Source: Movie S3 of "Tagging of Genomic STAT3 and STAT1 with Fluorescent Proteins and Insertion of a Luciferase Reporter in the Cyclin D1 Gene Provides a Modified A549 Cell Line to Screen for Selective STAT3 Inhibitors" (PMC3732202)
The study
The authors use zinc finger nucleases to insert fluorescent tags into the genomic STAT1 and STAT3 genes of A549 human lung carcinoma cells, so that both signalling proteins (transcription factors) are made under their own gene control and can be followed in living cells.

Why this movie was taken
It follows one isolated double-tagged clone given two ligands in sequence: 100 ng/mL IL-6 first, then 100 ng/mL IFN-γ (printed as "INF-γ") 30 min later. Labels in the frames mark the additions; the clock time of the IL-6 addition is not stated. Left: a transmitted-light view in relief (apparently DIC). Right: the same field in fluorescence, green = STAT1-GFP, red = RFP-STAT3; yellow or orange means both signals overlap. The paper does not say what the small bright spots in the cytoplasm are. Live imaging, 40x/1.3 oil objective; printed clock from 0 h 00 m to 1 h 53 m, 81 frames. No scale bar is visible in the frames seen.

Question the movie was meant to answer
Does the distribution of each tagged protein within the cells change after each ligand, and if so which protein, where and how soon?

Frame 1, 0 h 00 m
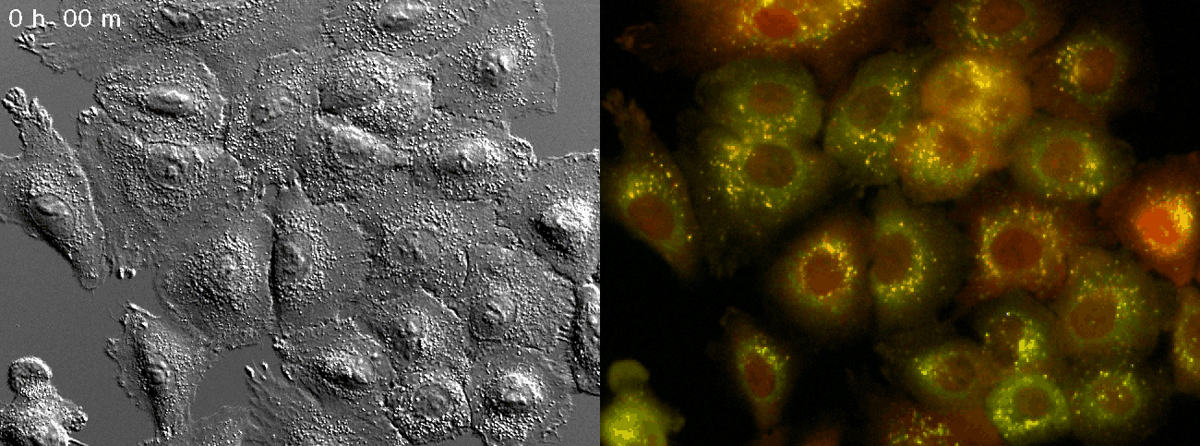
These A549 lung carcinoma cells are apparently still unstimulated, as no ligand label is on screen, and their two STATs are distributed differently. STAT1-GFP lies mainly in the cytoplasm and is weak over the nuclei, whereas RFP-STAT3 occupies both compartments, so the nuclei carry mostly RFP-STAT3. That fits other work, in which latent STATs shuttle continuously and unphosphorylated STAT3 is often partly nuclear at rest; a nuclear STAT3 signal alone is therefore not evidence of activation.

From other work, IL-6 acts through gp130 and JAK kinases, mainly to phosphorylate STAT3, with some STAT1; IFN-γ acts through its own receptor and JAK1/JAK2, mainly on STAT1. The phosphorylated dimers are retained in the nucleus, bind DNA and drive transcription until phosphatases release them. Giving the ligands in sequence tests whether each STAT responds selectively in the same cell.

The cells are spread and mostly in contact, with a few rounded ones. Signal strength and the balance of the two tags vary between cells even though they are clonal, so each nucleus is best compared with its own cytoplasm. The perinuclear spots emit in both channels; they could be autofluorescent lysosomes or vesicles holding tagged protein, and their overlap does not show that STAT1 binds STAT3.

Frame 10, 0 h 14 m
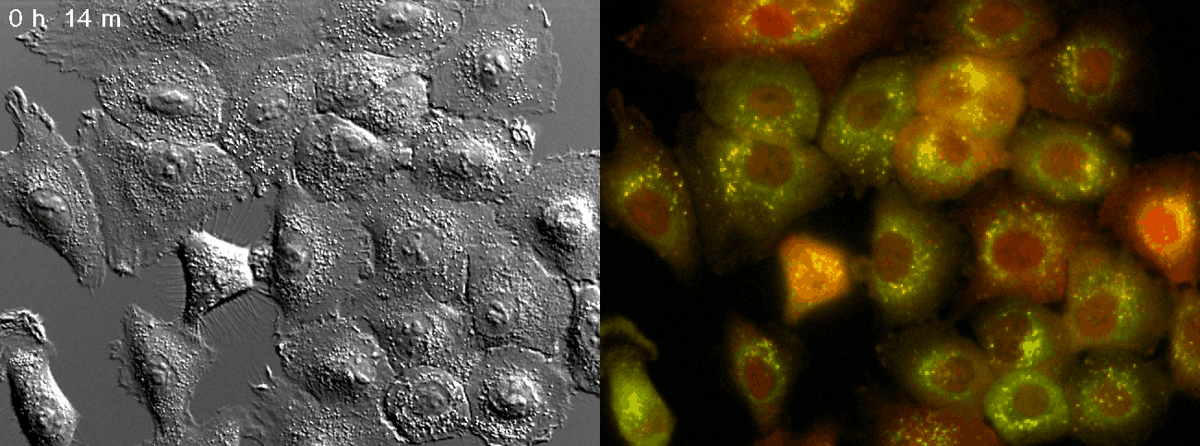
The two STATs keep their resting distribution: in the spread cells, nuclei still hold mainly RFP-STAT3 while STAT1-GFP stays mostly cytoplasmic. With no ligand label shown yet, this is apparently a stable baseline, against which a later shift can be judged.

One cell, however, is apparently entering mitosis. Its margin is already drawing in by 5 min, then it collapses mostly between 6 and 7 min and tightens slowly into an angular body tethered by thin retraction fibres. Such speed suggests actomyosin tension outpacing adhesion, which pulls in the membrane but leaves anchored strands. At the same moment the nucleus stops excluding STAT1-GFP: at 5 min a STAT1-poor disc sits inside the ring of perinuclear spots, and by 7 min that disc is as bright as the cytoplasm. The probable cause is nuclear envelope breakdown, which lets STAT1 mix through the cell, rather than cytokine-driven import; thickening of the cell adds brightness and some out-of-focus blur. Early death is less likely, since no blebbing fragments appear.

From about 11 min a small ruffled fold rises in the gap between this cell and its neighbour, as if an adjoining margin were moving into the vacated space. The knobbed cell at the colony's free edge meanwhile elongates and extends a thin, ruffled lamella, as motile cells do.

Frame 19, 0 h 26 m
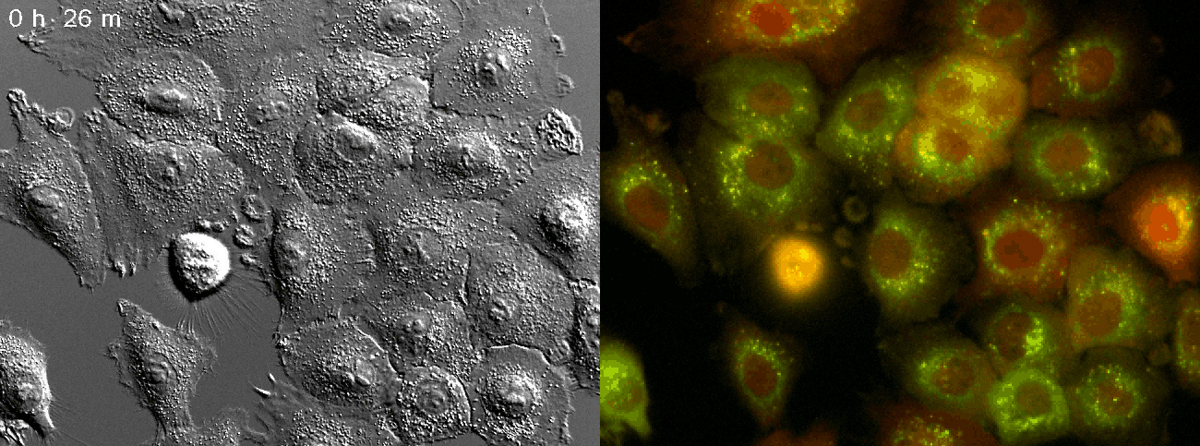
The contracted cell is in mitosis. A bar becomes visible across its middle at about 19-20 min and stays there to 26 min, slightly dim for RFP-STAT3, as expected for chromosomes gathered on a plate that STATs do not bind strongly. In a companion movie of these cells with a DNA dye, a bar of the same look in transmitted light coincides with the chromosome plate, in a cell rounding on retraction fibres in the same way. Cortical tension probably pulls in the remaining corners, leaving a nearly spherical body still anchored by the fibres at 26 min.

The spread cells still show no cytokine-type response: RFP-STAT3 fills their nuclei while STAT1-GFP remains mainly cytoplasmic. No ligand label has appeared, so this extends the apparent baseline.

Near the mitotic cell, the fold in the gap opens into a ring by 18 min, and further folds appear along the margin of the cell above it, then curl and round up. Their separate starting points suggest ruffles of thin neighbouring lamellae rather than pieces shed by the rounding cell; faint signal in both channels fits thin cytoplasm. The knobbed cell's lamella proves transient: it is gone by 18 min and the body shortens. A ruffle at the colony's upper free margin likewise expands into loops by 18-20 min, then folds into a compact mass, showing active membrane remodelling without STAT redistribution.

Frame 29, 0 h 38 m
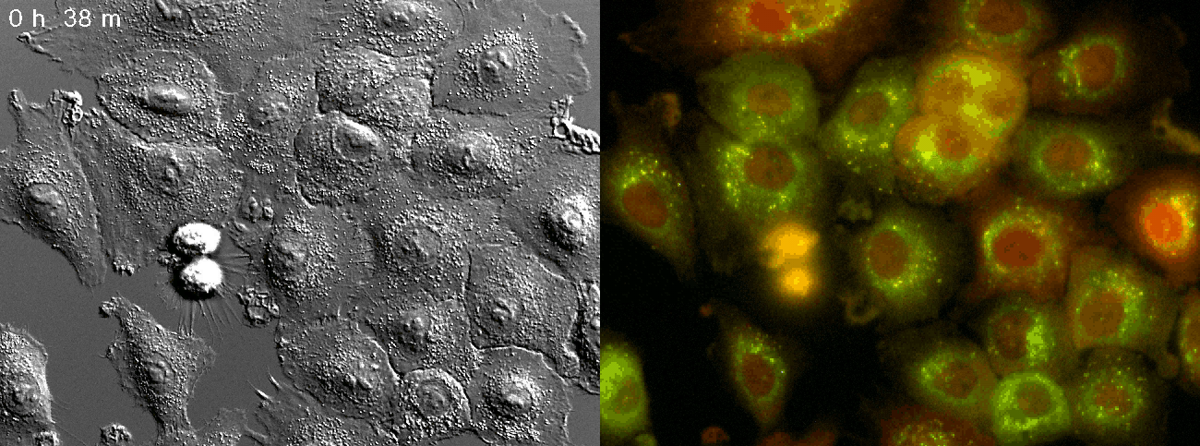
The mitotic cell passes from metaphase to cytokinesis. The central bar, slightly dim in fluorescence and consistent with a chromosome plate that largely excludes both STATs, is still single at about 31 min. The cell then elongates perpendicular to it by 33-34 min, is furrowed by 36 min, and forms two lobes joined at a narrow waist by 38 min. Anaphase spindle elongation and an actomyosin ring probably drive this; final abscission is not shown. Anaphase thus begins about 26 min after the nucleus stopped excluding STAT1, a normal pace for an unharmed human cell. Both daughters receive STAT1-GFP and RFP-STAT3, and retraction fibres still anchor them.

The small folds beside the dividing cell open into crescents, then crumple and shift. This resembles the looping, folding ruffles at other margins, so they are probably living membrane folds of neighbouring cells.

The spread cells show no clear STAT redistribution: their nuclei remain RFP-STAT3-rich and STAT1-GFP-poor, still without a ligand label.

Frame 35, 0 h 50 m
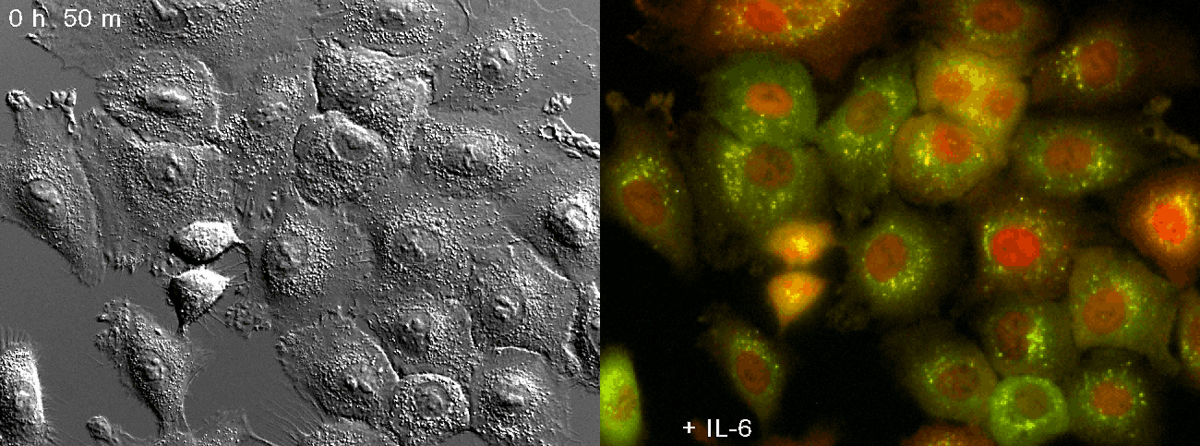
RFP-STAT3 accumulates in the nuclei as IL-6 is marked: by 50 min many nuclei are brighter, while the surrounding cytoplasm loses RFP-STAT3 in several cells. This supports relocation rather than new synthesis. IL-6 probably drives gp130/JAK phosphorylation of STAT3, and the resulting dimers are imported and retained. STAT1-GFP stays mainly cytoplasmic, so the early response is selective for STAT3. It is also uneven: the RFP-STAT3-rich cell right of centre and the clustered cells respond strongly, some neighbours only weakly, perhaps through differing receptor levels or timing.

The onset lies between 43 and 50 min; the 49 min fluorescence appears to repeat the 43 min image, so an instantaneous jump cannot be inferred.

The two daughters shed their round shape, growing pointed, attached ends by 49 min as they begin respreading. The clustered cells' upper margin and the cell at the lower left edge draw in over the same gap, perhaps from liquid handling rather than IL-6.

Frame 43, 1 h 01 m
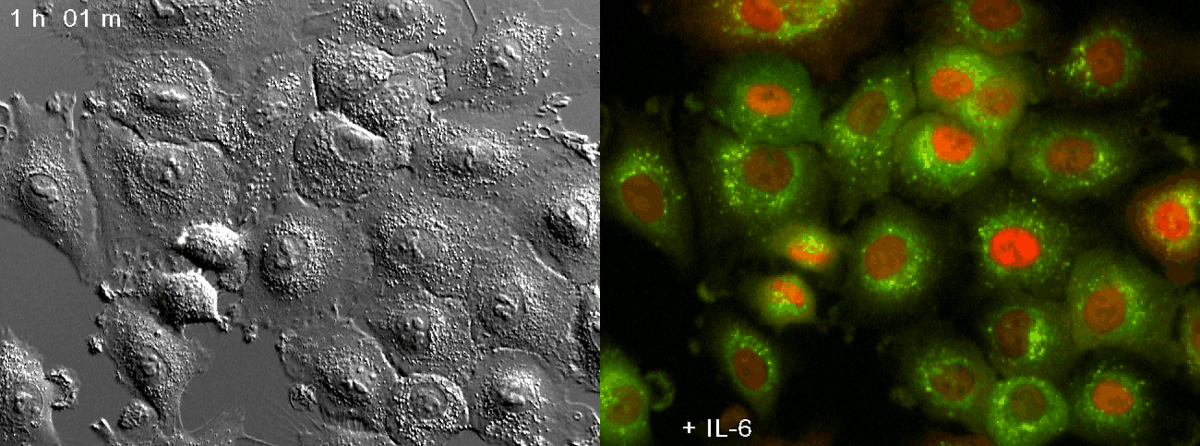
IL-6 signalling holds RFP-STAT3 in the nuclei while the cytoplasm keeps emptying. The strongly responding nuclei reach their peak by about 53 min and then only hold it, whereas cytoplasmic RFP-STAT3 falls steadily to about 60% of its pre-IL-6 level by 61 min, so the median nucleus-to-cytoplasm ratio climbs from about 1.5 to 2. In the clustered cells, the cytoplasm therefore shifts from mixed signal to mainly STAT1-GFP. Import of phosphorylated STAT3 probably outpaces export at first, then the two approach balance in the nuclei. STAT1-GFP shows no clear nuclear gain, so the response remains selective.

Relocation does not explain everything. Several neighbours lose cytoplasmic RFP-STAT3 with little or no nuclear brightening, and the field's total RFP-STAT3 falls by about a third between 43 and 61 min. Bleaching, display scaling or a real loss of protein could contribute, but none would brighten the nuclei elsewhere.

The mitotic daughters develop distinct, compact RFP-STAT3-rich nuclei by about 53-55 min, with STAT1-GFP concentrated beside them. They have probably rebuilt import-competent nuclear envelopes, although cell flattening also improves nuclear visibility. They push out small ruffles or blebs and shift slightly apart by 61 min, still incompletely spread.

The lower-left cell flattens again and forms a looped ruffle, so its earlier contraction was transient.

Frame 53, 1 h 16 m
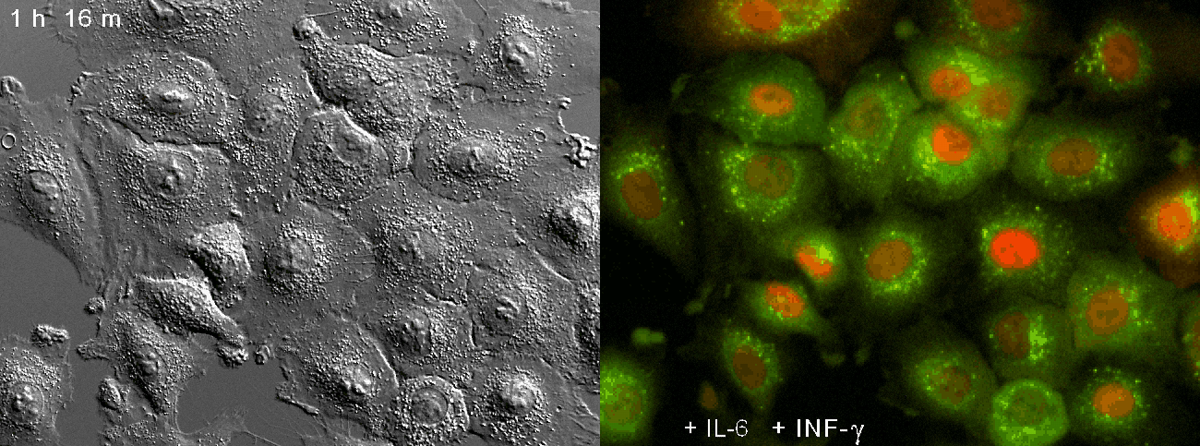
STAT1-GFP is beginning to enter the nuclei now that IFN-γ is marked. Through 1 h 11 m, under IL-6 alone, RFP-STAT3 stays nuclear and STAT1-GFP mainly cytoplasmic, with only small fluctuations, so the IL-6 response has levelled off without drawing in much STAT1. By 1 h 16 m, the first new fluorescence image after the gap in which IFN-γ was probably added, several weakly labelled nuclei, notably in two neighbouring cells below and left of the cluster, gain STAT1-GFP and contrast less with their cytoplasm. In the more leftward of the two, nuclear STAT1-GFP is up by about 40%. RFP-STAT3 in these same nuclei is unchanged, so the shift is a gain of STAT1 and not a loss of STAT3. IFN-γ receptor-bound JAK1/JAK2 probably phosphorylates STAT1, whose dimers are then imported. The change is early and uneven: most other nuclei have barely moved. The strongest RFP-STAT3 nuclei remain bright, so IFN-γ has not broadly expelled STAT3.

The mitotic daughters keep respreading: the lower one gradually lengthens and extends processes, most clearly by 1 h 16 m, while its nucleus becomes better defined. The upper one stays more compact.

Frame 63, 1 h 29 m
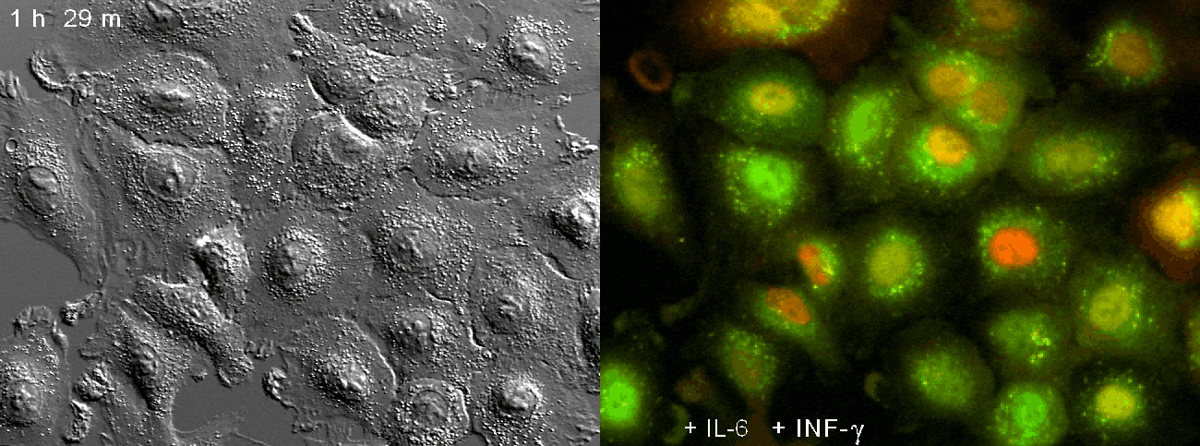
IFN-γ signalling now drives STAT1-GFP into the nuclei of essentially all spread cells. In the two early responders beside and below the cluster, the nucleus matches its cytoplasm by about 1 h 19 m and is the brighter compartment from 1 h 21 m; in almost every spread cell the nucleus is the brighter one by 1 h 24 m, and median nuclear STAT1-GFP has doubled since 1 h 11 m. That supports rapid import of existing protein, probably phosphorylated STAT1 dimers brought in faster than they are dephosphorylated and exported; new synthesis would be slow for a doubling within about 18 min. The cytoplasm dims only slightly so far, as expected if it is the much larger pool, although light spilling from the bright nuclei may mask some loss.

RFP-STAT3 stays: the cluster's nuclei shift to mixed signal because STAT1 joins STAT3 there rather than replacing it. Overlap at this resolution does not show heterodimers.

The response is uneven. The strongest RFP-STAT3 nucleus, right of centre, looks little changed because its STAT3 signal dominates the overlay, yet its STAT1-GFP rises by about half and overtakes the cytoplasm by 1 h 29 m, later than in other cells. The mitotic daughters lag most, keeping RFP-STAT3-rich nuclei with little STAT1-GFP gain; recent division may limit their receptors or signalling, but that is a guess.

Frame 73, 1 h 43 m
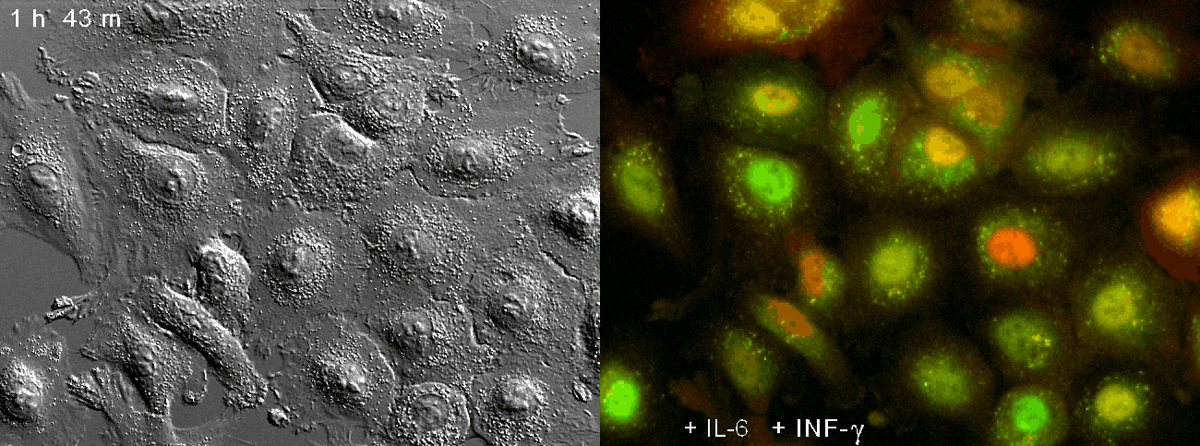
The IFN-γ response has levelled off inside the nuclei while the cytoplasm goes on losing STAT1-GFP. Nuclear STAT1-GFP reaches its plateau at about 1 h 32 m and holds; cytoplasmic STAT1-GFP falls by roughly a quarter between 1 h 29 m and 1 h 43 m. The early responders, and a nucleus at the bottom edge, therefore stand out more sharply through the draining of their surroundings, not through further filling. Import and retention of phosphorylated STAT1 probably still draw on the cytoplasm. The signal summed over the field also declines by about a fifth, so bleaching or another loss of GFP signal may contribute; but a uniform loss would dim nuclei as well, so their steadiness suggests continued net transfer.

The cluster's nuclei keep their mixed signal as STAT1-GFP declines around them, and the strongest RFP-STAT3 nucleus, right of centre, remains STAT3-rich while holding the STAT1 it gained. STAT3 therefore persists well into the IFN-γ response, perhaps because IL-6 is still present.

The daughters' nuclei also remain RFP-STAT3-rich, without an absolute STAT1 gain; they only become slightly brighter than their own dimming cytoplasm. The lower daughter stretches into a narrow spindle, mainly by 1 h 39 m, while its sister stays compact: the two respread at different rates.

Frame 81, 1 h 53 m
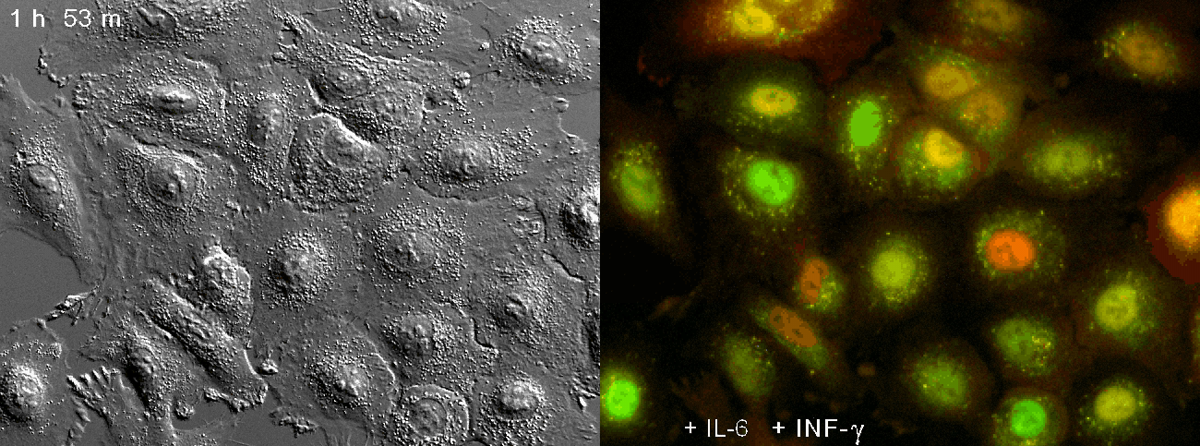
IFN-γ signalling has reached a near-steady state inside the nuclei: STAT1-GFP has held its level there since about 1 h 32 m, and small brightness changes in single nuclei come and go. No nucleus visibly returns STAT1 to the cytoplasm, which instead dims a little further, so nuclear import and retention of phosphorylated STAT1 now roughly balance dephosphorylation and export. In other work, STAT1 leaves DNA, is dephosphorylated by the nuclear phosphatase TC45 and is then exported (PMC4029728), so the movie may end before shutdown.

RFP-STAT3 also persists in the cluster's mixed-signal nuclei and in the strongly labelled nucleus right of centre. Within this clone, IL-6 moved mainly STAT3 within about 7 minutes of the last clear baseline; IFN-γ then added STAT1, first by 1 h 16 m and in almost every spread cell by 1 h 24 m, without broadly displacing STAT3.

The mitotic daughters' nuclei remain RFP-STAT3-rich, with dim patches that are probably nucleoli excluding STATs. The upper daughter flattens mainly after 1 h 49 m, exposing its nucleus more clearly, while its sister remains spindle-shaped.

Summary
These A549 cells route two cytokine signals through two transcription factors. At rest, to about 43 min, STAT1-GFP is mainly cytoplasmic while RFP-STAT3 occupies both compartments. By 50 min, with IL-6 marked, RFP-STAT3 brightens many nuclei; responding nuclei peak by about 53 min while the cytoplasm goes on losing RFP-STAT3 to about 1 h 01 m, and STAT1 hardly follows. IFN-γ is marked by 1 h 16 m, when STAT1-GFP begins entering nuclei. By 1 h 24 m the nucleus is the STAT1-richer compartment in almost every spread cell; nuclear STAT1 levels off near 1 h 32 m, the cytoplasm keeps draining to 1 h 53 m, and nuclear STAT3 persists.

From other work, receptor-bound JAKs phosphorylate STATs, and the dimers are imported and kept nuclear until they are dephosphorylated and exported (reviewed in PMC6895884). The relocation fits this, but phosphorylation and transcription are not shown.

Meanwhile one cell enters mitosis: it contracts from about 5 min, its nucleus stops excluding STAT1 by 7 min, a chromosome-plate-like bar shows from about 20 min, and it divides by 38 min and respreads as two daughters. The other cells ruffle and remodel their margins throughout.

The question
Yes, both distributions change, and the movie answers which protein and where clearly, but how soon only partly. RFP-STAT3 moves from cytoplasm to nucleus after IL-6: compare 26 min with 1 h 01 m. STAT1-GFP makes the same move after IFN-γ: compare 1 h 01 m with 1 h 29 m and 1 h 53 m. STAT3 is visible within about 7 min of the last clear baseline; STAT1 is first visible within about 5 min of its last baseline (1 h 11 m) and clear in most cells within about 10-13 min. Each fluorescence image is shown twice and both additions fall in gaps, which limits precision. The companion movie with the ligands in reverse order supports selectivity: IFN-γ alone moved STAT1 but hardly STAT3, and IL-6 then moved STAT3. Without untreated controls or raw channel intensities, one point stays open: total RFP-STAT3 signal falls by about a third after IL-6 here, but not in the reverse-order movie, so relocation alone does not account for the dimmer cytoplasm.

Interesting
1. The new daughters have RFP-STAT3-rich nuclei by 1 h 01 m but show no absolute gain of nuclear STAT1-GFP by 1 h 53 m, only a slight rise relative to their dimming cytoplasm, while median nuclear STAT1 doubles in spread cells. Early G1 cells may respond poorly to IFN-γ, or flattening of these thick cells may hide a gain. Confidence is low, with one division. Test: image many divisions with a cell-cycle reporter, measuring IFN-γ receptor and phospho-STAT1.

2. Clonal cells differ: two nuclei with weak RFP-STAT3 after IL-6 become among the strongest for STAT1-GFP (up about 2.4- to 3.4-fold), whereas the brightest STAT3 nucleus gains only about half. Yet across 16 spread cells nuclear STAT3 does not predict STAT1 gain, nor does it in the reverse-order movie, so independent variation in abundance is more likely than competition. In HeLa cells STAT1 and STAT3 do compete for gp130 (PMC6914340), so a modest effect is not excluded. Test: quantify raw channels in many cells and deplete STAT3 before IFN-γ.

3. Perinuclear spots persist while the diffuse STAT pools relocate. Their RFP-channel share falls from the first minutes, long before IL-6, so that fall is not a cytokine effect; it partly recovers late, which simple bleaching does not explain. They may be autofluorescent lysosomes, or vesicles holding STATs that do not exchange. Confidence is moderate for persistence, low for identity. Test: untagged parental cells, lysosome and endosome markers, and FRAP.

